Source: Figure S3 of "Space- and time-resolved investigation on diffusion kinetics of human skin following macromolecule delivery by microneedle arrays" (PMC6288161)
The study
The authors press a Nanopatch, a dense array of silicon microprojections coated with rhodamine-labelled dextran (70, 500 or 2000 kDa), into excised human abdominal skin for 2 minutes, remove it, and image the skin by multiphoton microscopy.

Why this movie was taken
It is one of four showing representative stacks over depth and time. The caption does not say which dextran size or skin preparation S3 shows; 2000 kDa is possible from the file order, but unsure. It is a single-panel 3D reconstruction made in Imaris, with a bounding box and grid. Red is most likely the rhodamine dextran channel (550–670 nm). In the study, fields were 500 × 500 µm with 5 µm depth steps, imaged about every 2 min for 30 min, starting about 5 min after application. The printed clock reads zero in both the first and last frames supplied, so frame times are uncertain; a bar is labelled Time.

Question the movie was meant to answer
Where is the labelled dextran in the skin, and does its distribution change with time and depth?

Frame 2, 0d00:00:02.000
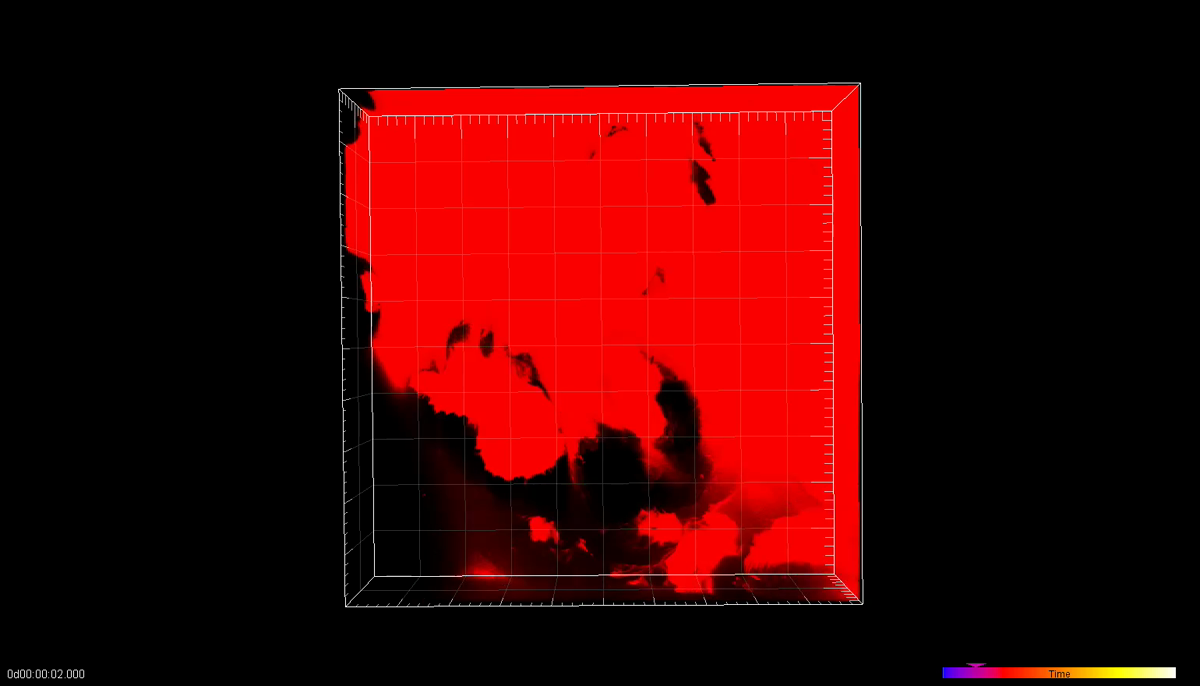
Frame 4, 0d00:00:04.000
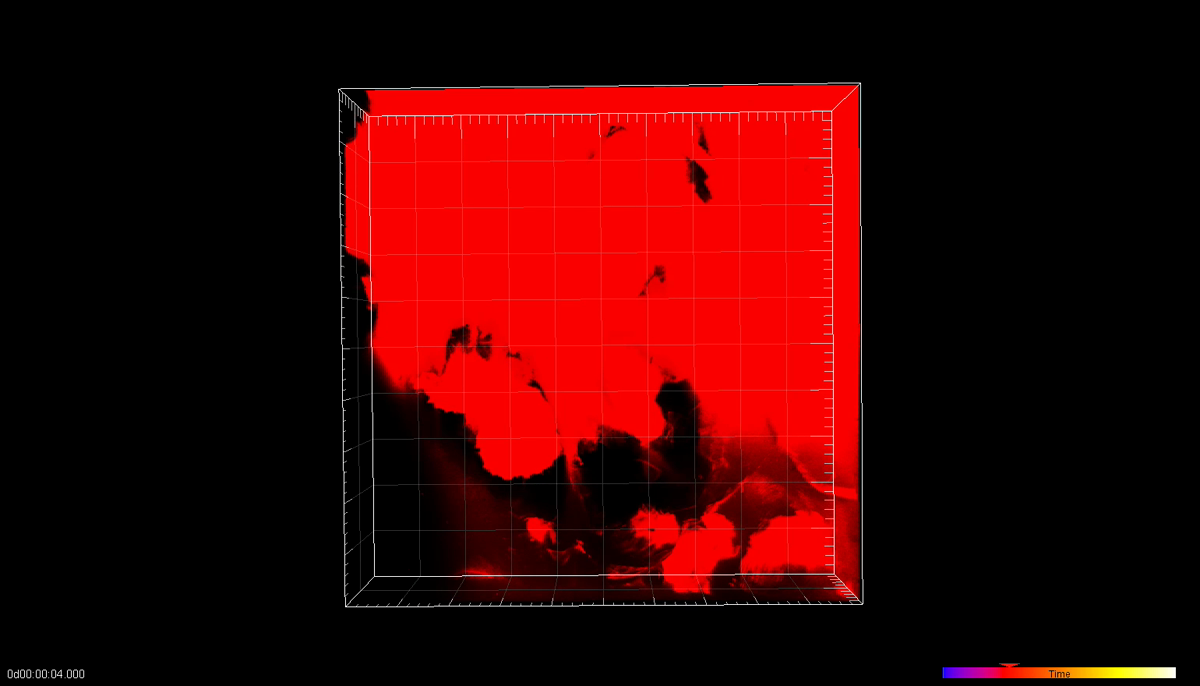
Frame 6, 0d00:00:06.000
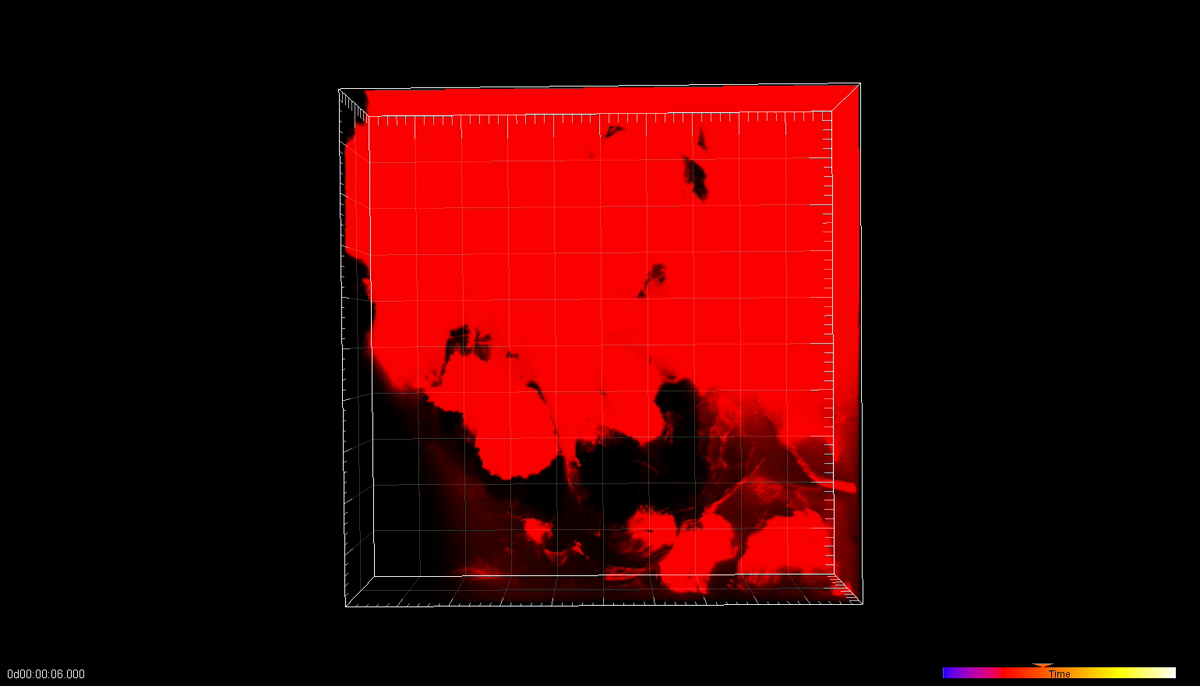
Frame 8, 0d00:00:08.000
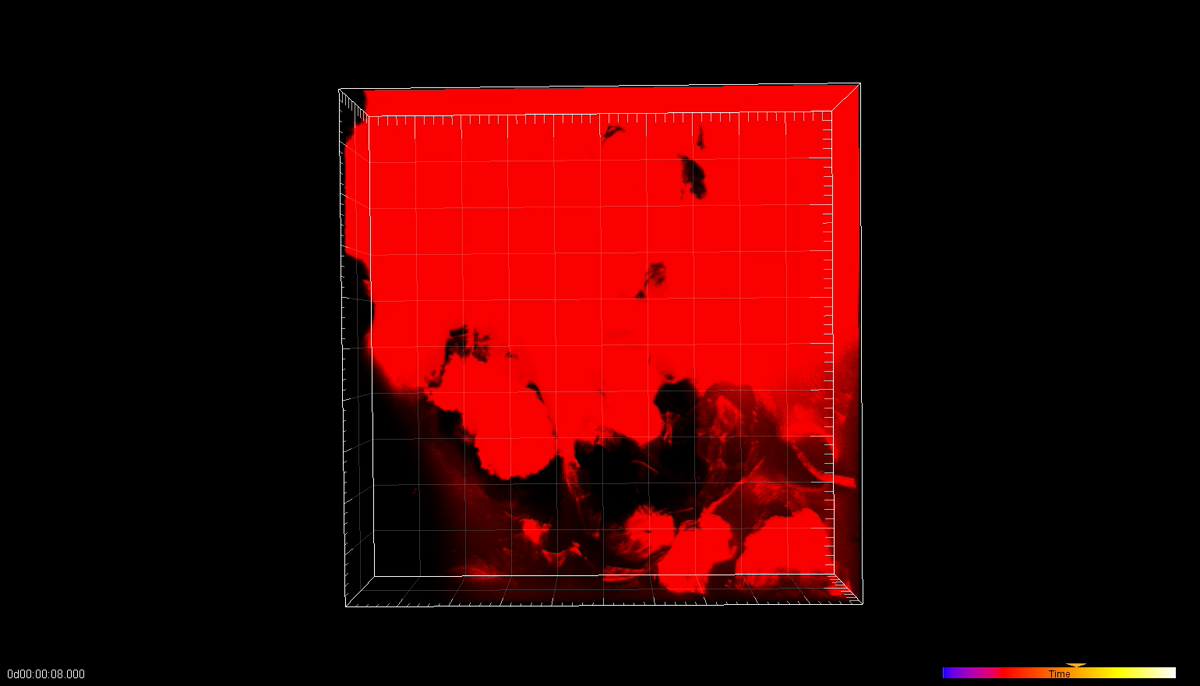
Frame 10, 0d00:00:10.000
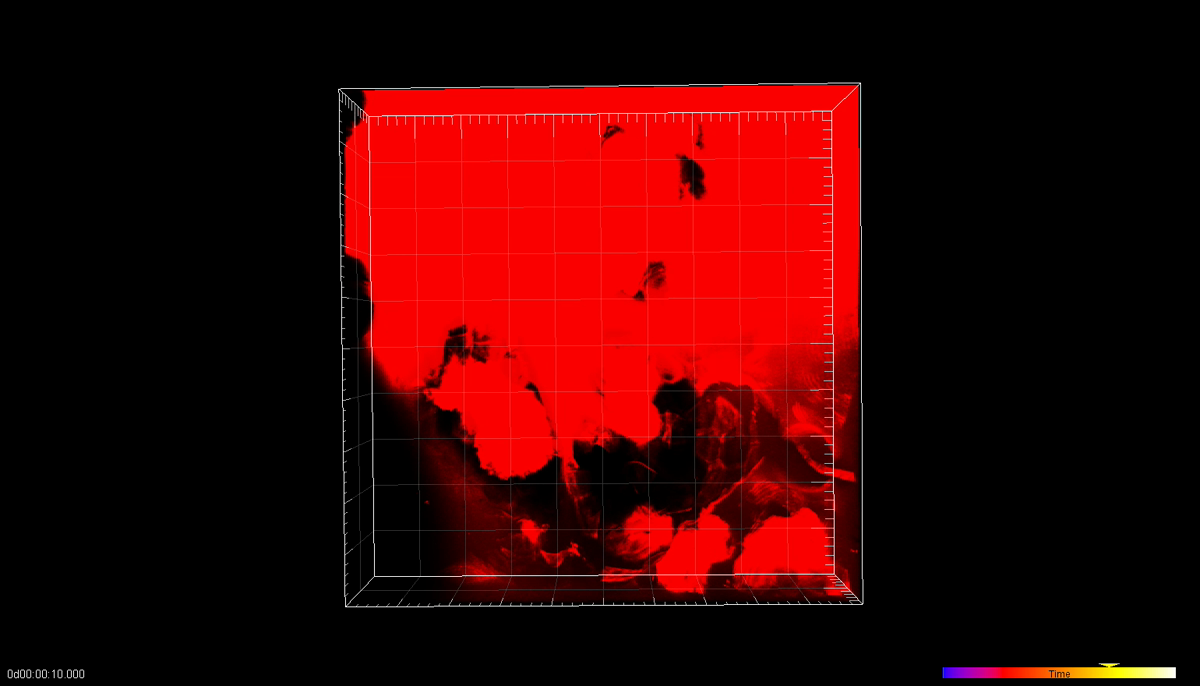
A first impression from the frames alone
Dextran is lost from one region in a directional sweep that uncovers fixed labelled relief, while the rest of the sheet holds. Seen: the sheet beside and above the lower lobes gives way from the lobes toward the middle of the field over the whole series, exposing strands, an arch, a star-shaped knot and striations. The scalloped border and most of the sheet barely change. The exposed structures keep their shape, so a thinner signal is being removed from over or between them. Inference: a dissolved dextran film may be draining along furrows, being wicked into tissue, or being squeezed out as the skin recovers from compression. A concentration falling through display saturation would also look like a moving margin. Planar diffusion into the skin should thin the sheet everywhere, so this one-sided loss suggests fluid transport or tissue motion could contaminate a diffusion measurement.

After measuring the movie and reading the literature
Surface dye recedes from one side of skin
In one piece of human skin imaged after a microneedle patch was removed, the dye layer over one folded corner faded mostly from that corner inward while skin autofluorescence filled the same corner and six dark gaps closed up, but whether fluid flow, skin movement, depth drift or sideways diffusion caused it is untested.

The cause of this event is untested: the test that would settle it, dextran against depth after aligning each stack to the tissue, cannot be run on rendered movies. What can be checked is the event, in one specimen.

When the Nanopatch comes off, much of its coating stays on the skin surface and in furrows. In the lower right of this movie the red layer gives way from the folded lobes toward the middle. Its margin climbs from y=473 to 328 between frames 2 and 14, and strands, an arch and a star-shaped knot appear. These shift sideways by only about 2 pixels.

The movie is a poor witness, since over half the box is saturated. S1 shows the same stack dimmer. Its loss is still regional: the swept patch keeps 45% of its signal and the upper-left sheet 98%. But three of four other sheet or lobe regions lose about a fifth or more, hidden in S3 by clipping. The sweep order is also only partial: 14 of 23 rows follow it, and nine do not.

The green movies add what the first reader could not see. Autofluorescence spreads into the same corner, its dim area shrinking in 13 of 13 steps, and six of six dark gaps that I measured shrink by over half. My preferred reading, at about 45%, is that the skin recovers or settles and surface liquid is displaced. Several measurements do not help it. The lower-left furrow dims before it brightens; lower-right lobe patches go both ways; red dark islands grow as green gaps close; and the green haze lacks cell texture, so it may be fluid or reduced masking.

Two rivals remain serious. The specimen may drift in depth, so that a tilted layer leaves the stack. Or dextran may diffuse sideways through liquid, because square-root time fits the front as well as linear time does. Bleaching and uniform loss are unlikely.

The paper knows of flooded furrows, picks holes away from them, and measures hole aperture. Fig 4a already shows one-sided darkening of the surface layer, one of three dextran sizes; 4b and 4c do not. The sweep is not described in the passages I read. PMC7075281 reports microneedle indentations resealing over hours. What is left as new is one measured sweep that coincides with gap closure. There is no independent repeat, and no effect on the published diffusivities is shown. It is a caution for this kind of imaging, not a new process.

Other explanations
1. Depth drift of specimen or focus (about 25%). For: a tilted layer leaving a fixed stack gives a moving front over static lateral relief, with red and green changing together; Fig 4c changes its visible surface at nominal 0 µm between 5 and 13 min. Against: upper-left sheet unchanged (0.98). Not excluded; overlaps with tissue re-expansion.
2. Diffusion of dextran through liquid toward a dextran-poor margin (about 20%). For: at the paper's 1-10 µm2/s or faster in water, 100-200 µm in about 25 min is reachable (inference); the front fits sqrt(t) slightly better. Against: does not by itself explain green infilling or gap closure. Not excluded.
3. Saturated display of a uniform loss: rejected by unsaturated S1.
4. Bleaching: unlikely (under 3%), with 0.98, 0.45 and 1.24 in one field.
5. Intense red masking green: could explain the green rise only. In the region, green is highest at intermediate red and lowest where red is darkest, and the red and green changes correlate at -0.16, with red clipped. Not excluded.

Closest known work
PMC6288161 (opened; nearest): same data. Reports surface deposits and flooded furrows, allows for changing hole size, and displays one-sided surface darkening in Fig 4a. Left as new: the measured regional sweep in one stack, and its coincidence with green infilling and gap closure.
PMC7075281 (opened, selected passages): microneedle channels imaged ex vivo in porcine skin; indentations shallower at 4 h, nearly resealed at 24 h; particles remaining in furrows. Same: closure and furrow retention. Differs: hours, no moving surface layer in the passages read.
PMC7609754 and PMC9911480 (not opened; abstract openings only): micropore lifetime in people, and a model of skin stretch with macromolecule diffusion. Leads only.

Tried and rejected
Uniform loss hidden by saturation: rejected with S1. Repeated frames as cause: only 8/9, 11/12 and the return at 15. Lateral drift: about 2 px in the relief, too small; the S4 fibre box returned exactly zero, probably locked to the fixed grid, and is not used. Front kinetics: inconclusive. Red-green change correlation: -0.16, inconclusive because red is clipped. S1 rectification used box corners, the fourth extrapolated; image correlation with S3 only 0.66-0.73, so rows and timings are approximate and ignore depth parallax. Six searches found no report of a receding film; that is not proof of absence. Correction on checking: 6 of 6, not 5 of 6, measured gaps shrink by over half.

